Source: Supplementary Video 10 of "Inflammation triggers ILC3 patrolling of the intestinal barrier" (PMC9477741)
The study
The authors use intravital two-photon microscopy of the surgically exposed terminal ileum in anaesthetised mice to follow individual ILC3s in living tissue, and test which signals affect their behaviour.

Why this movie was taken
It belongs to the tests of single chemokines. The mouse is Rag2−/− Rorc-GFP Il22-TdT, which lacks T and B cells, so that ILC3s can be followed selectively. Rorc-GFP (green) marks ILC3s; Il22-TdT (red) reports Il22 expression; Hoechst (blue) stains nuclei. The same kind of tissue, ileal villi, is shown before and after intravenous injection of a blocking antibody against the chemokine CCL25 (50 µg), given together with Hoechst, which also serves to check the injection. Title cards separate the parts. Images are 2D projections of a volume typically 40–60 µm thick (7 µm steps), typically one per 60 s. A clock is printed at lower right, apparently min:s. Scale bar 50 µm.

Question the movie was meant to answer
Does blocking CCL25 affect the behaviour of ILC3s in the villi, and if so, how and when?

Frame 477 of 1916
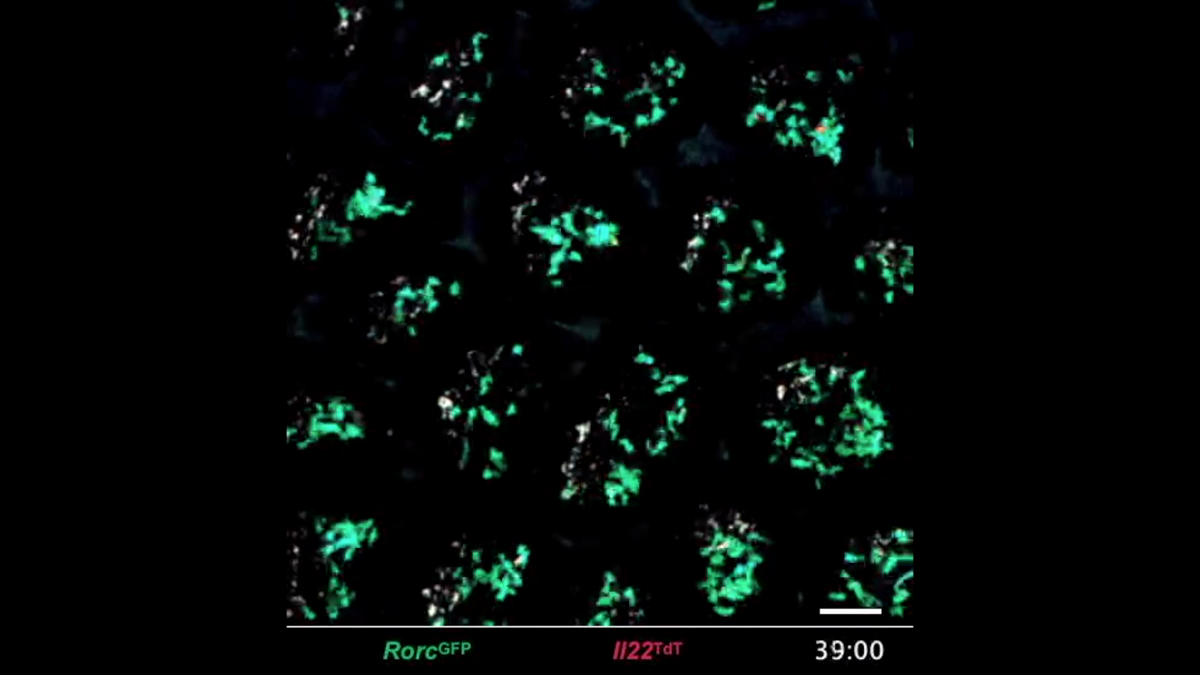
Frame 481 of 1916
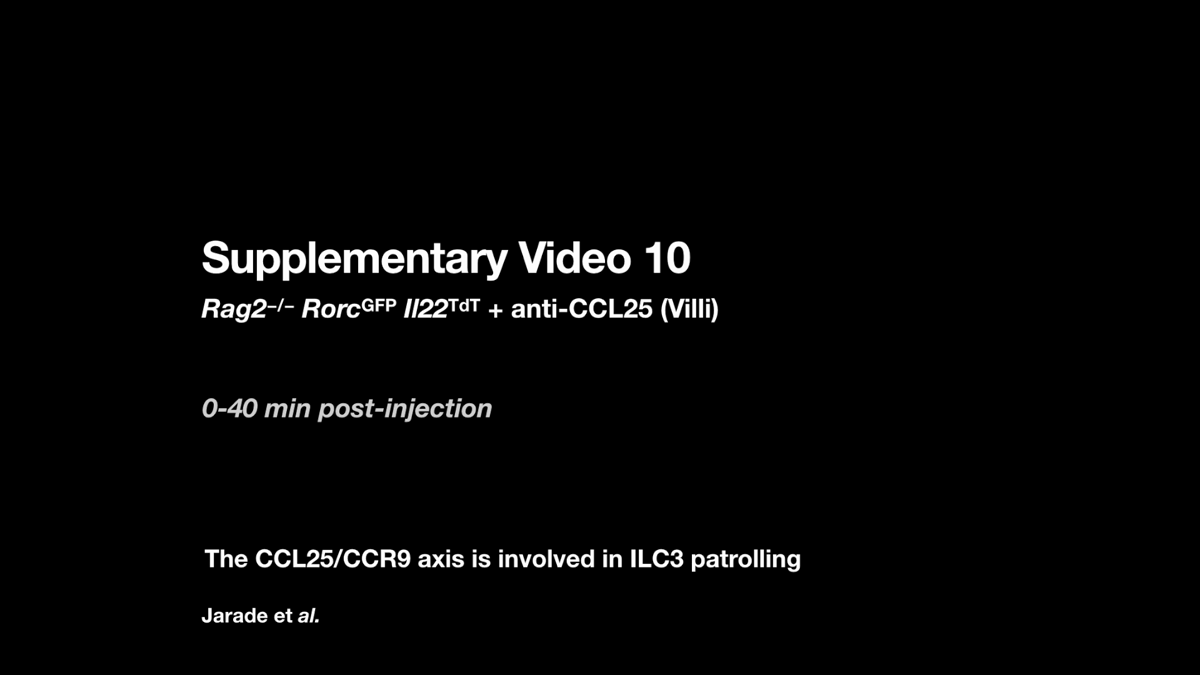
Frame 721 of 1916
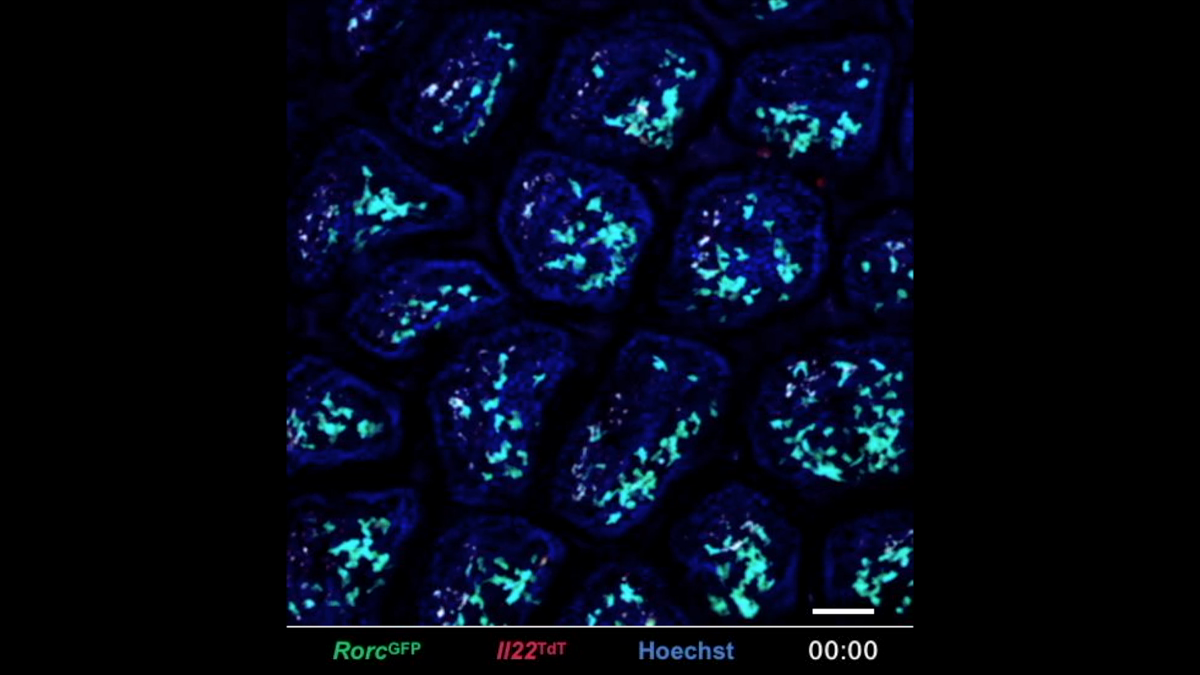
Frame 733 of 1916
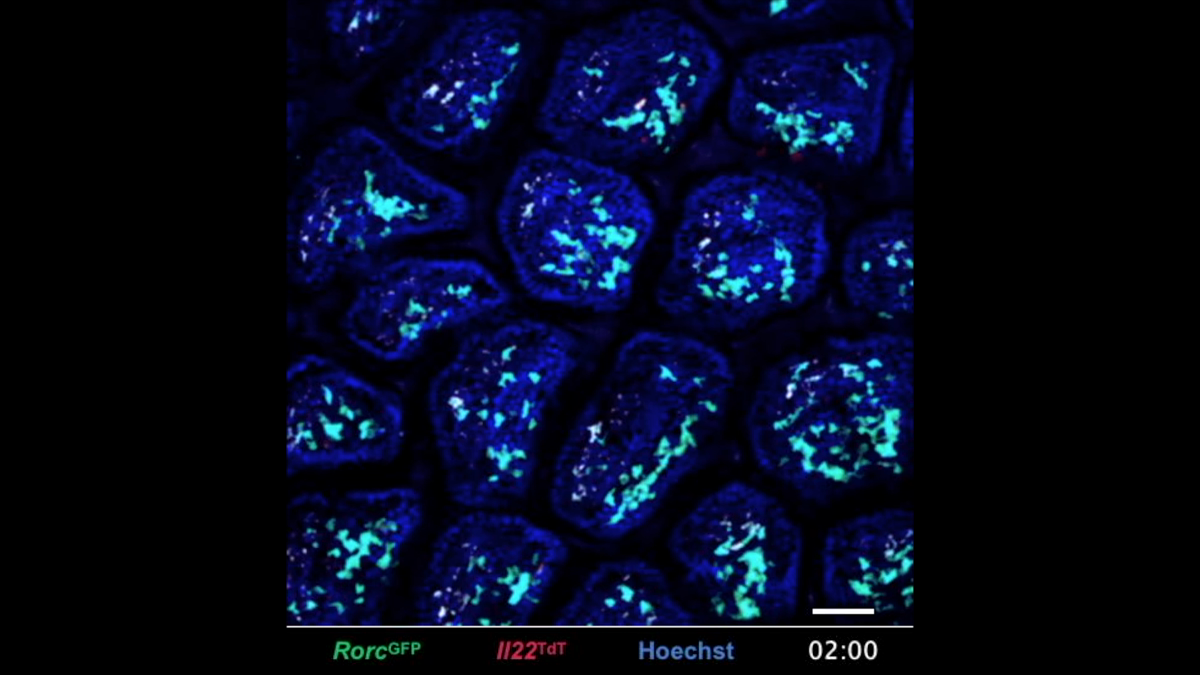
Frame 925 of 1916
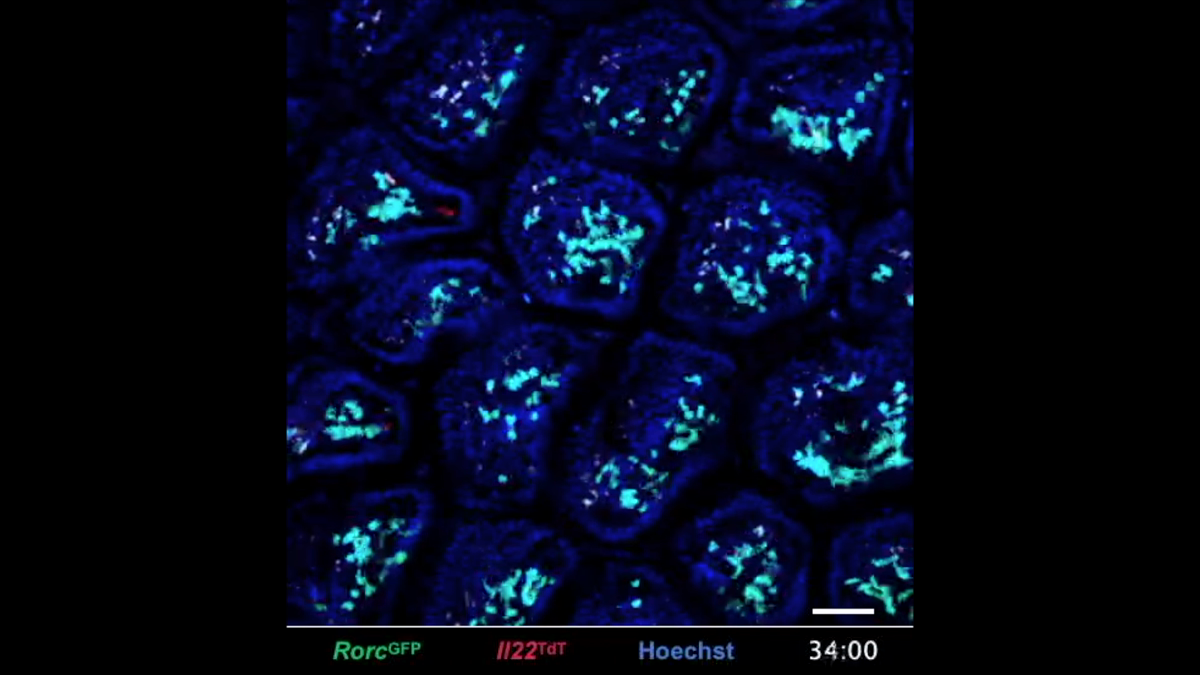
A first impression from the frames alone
The most traceable moving Il22-TdT cells show little or no visible Rorc-GFP. In the frames, several Il22-TdT cells that stand clear of neighbours look almost purely TdT-positive, while other TdT signals, mostly those overlapping ILC3 clusters, look mixed with GFP. The clearest long movements (baseline, 34-39 min and 111-117 min) come from these apparently GFP-low cells. It is established that IL-22 can also come from cells other than RORγt-high ILC3s, and that reporter protein can outlast the activity of its gene. By inference, the cells that keep moving after anti-CCL25 may be RORγt-low ILC3s, ex-ILC3s or another Il22-expressing cell, and may not depend on CCR9. They would then be poor evidence that the ILC3 block is incomplete. Display scaling, with strong TdT hiding weak GFP, is the main alternative.

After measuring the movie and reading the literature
Red-only moving gut cells: partly a display bias
Three wandering red (Il22-reporter) cells in mouse gut villi do show little green (ILC3 marker), but after the injection the colour overlay hides red inside green cells, so these few cells cannot show that the cells still moving after the antibody are a separate type.

The decisive tests cannot be run here: raw channels, cell markers, and GFP level against speed after antibody (only four TdT tracks). So the proposal that the remaining movers are RORγt-low and independent of CCR9 is untested, and the movie is weak evidence for it.

All three named cells exist and are GFP-low. None can be called GFP-negative. The baseline traveller moves about 7.6 µm/min. Of 14 sampled frames with dark surroundings, its green is 56-97 in seven and 12-28 in five; in the brighter ones the green has the cell's shape. The two cells seen after antibody have green of 12-30, slightly above their surroundings. This may be faint GFP or colour from the red display. They move about 4 µm/min, net 16 and 24 µm.

Does low green go with movement? The evidence is mixed. In the baseline, inclusive detection gives rho -0.82 (12 tracks), strict detection +0.14 (8 tracks). After injection, two of two movers are GFP-low, but so is one of two near-stationary cells. Their speed exceeds the paper's plotted average at those times, about 2 µm/min or less, though within its spread. In the other four movies together rho is -0.11 (p=0.16, 189 tracks); adding this movie gives -0.15 (p=0.04). Six of eleven segments are negative, four positive, one zero. A weak link is therefore not excluded; a consistent one is not seen.

Why do the movers look purely red? GFP is drawn blue-green and becomes cyan after Hoechst. Red added to cyan looks near-white. I added synthetic TdT to real pixels. At the brightness of the two late cells, red was recognised on 0% of 1,640 GFP cells after injection, against 74-100% in dark tissue. At a brighter level it was 2-6%, and at the brightest 26-42%. A TdT mover with ordinary GFP is thus mostly missed after injection. This selection covers two of the three cells. It does not explain the baseline traveller well, because bright red was still recognised on 73% of GFP cells before injection; nor does it make a cell's own green low.

The paper's flow cytometry puts 96.7% of TdT+ CD3- cells in the RorcGFP+CD127+ gate, with a small tail below. That these three cells belong to the low end of ILC3s is inference. The paper reports similar speeds for TdT+ and TdT- GFP+ ILC3s and residual movers after antibody, but never sorts by GFP level. Its faster Ncr1GFP-Il22TdT+ cells concern NKp46.

Conclusion: three GFP-dim Il22-TdT cells are real. Their standing as the movers after antibody is largely a matter of what the overlay makes visible, and the same masking means this movie cannot measure how completely TdT+ cells are blocked.

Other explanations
A. GFP-low/negative Il22-expressing cells that wander without CCR9 (ex-ILC3, ILC1-like, other): about 12%. For: 2 of 2 post-antibody movers tracked are GFP-low; their about 4 µm/min is above the plotted ILC3 average at those times (about 2 or less), though within the plotted spread and measured differently; Video 10 baseline and Video 8 (rho -0.47 and -0.68 in two of three segments) and Video 11 after isotype (-0.50, -0.68; n=5, 7) lean the same way; a small tail lies outside the GFP+ gate. Against: the traveller has green; positive or null rho in Video 11 baseline (+0.48), Video 9 (0.00, +0.21, +0.66), Video 8 last part (+0.19), Video 5 (-0.03, 84 tracks); one GFP-low cell is near-stationary after antibody. No marker or CCR9 test, and no GFP-low cell was followed from before to after antibody.
B. Strong TdT hiding weak GFP (the reader's alternative): about 5% as sole cause. Green can be read separately and is low where red is unsaturated. The tested bias runs the other way: GFP hides TdT.
C. Depth and black-level clipping: about 15% as main cause, likely contributory. The traveller's green varies from 12 to 97, partly with red. Untestable in a rendered projection.
D. Autofluorescence or bleed-through: about 3%. The autofluorescent specks here are whitish, not red.

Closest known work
PMC9477741 (source, opened) is nearest: same cells and imaging, flow plot with a low-GFP tail, and a faster Ncr1GFP-Il22TdT+ population; it does not relate RorcGFP level to speed or to CCL25 dependence. PMC7025824 (opened by keyword): RORγt protein and IL-22+ frequency fall in CCR6- ILC3s without c-Maf; no motility. Search listings only, not opened: PMC10985070 (β-catenin suppresses RORγt in ILC3s), PMC9283510 (intravital imaging of Rorc+ cells in bladder). What is left as new is only the untested question whether RorcGFP-low Il22+ cells move differently; five searches found no paper on it.

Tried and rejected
Strict red threshold for all cells: favours GFP-low cells; an inclusive one was added, but it too loses strongly green cells, so the speed test covers a limited GFP range. Baseline rho -0.82 as a finding: not upheld by strict detection (+0.14) or by the other movies pooled (-0.11, p=0.16). The null of 0.00 (p=0.97, 126 tracks, Videos 5, 9, 11) left out Video 8 after its result was known and is dominated by Video 5 (84 tracks), so it is not used as the main test. Fall in TdT blobs from 5.7 to 0.3 per frame after injection: not read as biology, since masking, Hoechst and depth change together. Cells 2 and 3 as 'no GFP': withdrawn, green is slightly above the floor. The t0-17 GFP-low baseline track as a slow cell: withdrawn, it measures 6.9 µm/min. Absolute speeds in Video 8 baseline: discarded, printed clock implausible. Limits: nearest-neighbour tracks with possible swaps, compressed rendered projections.

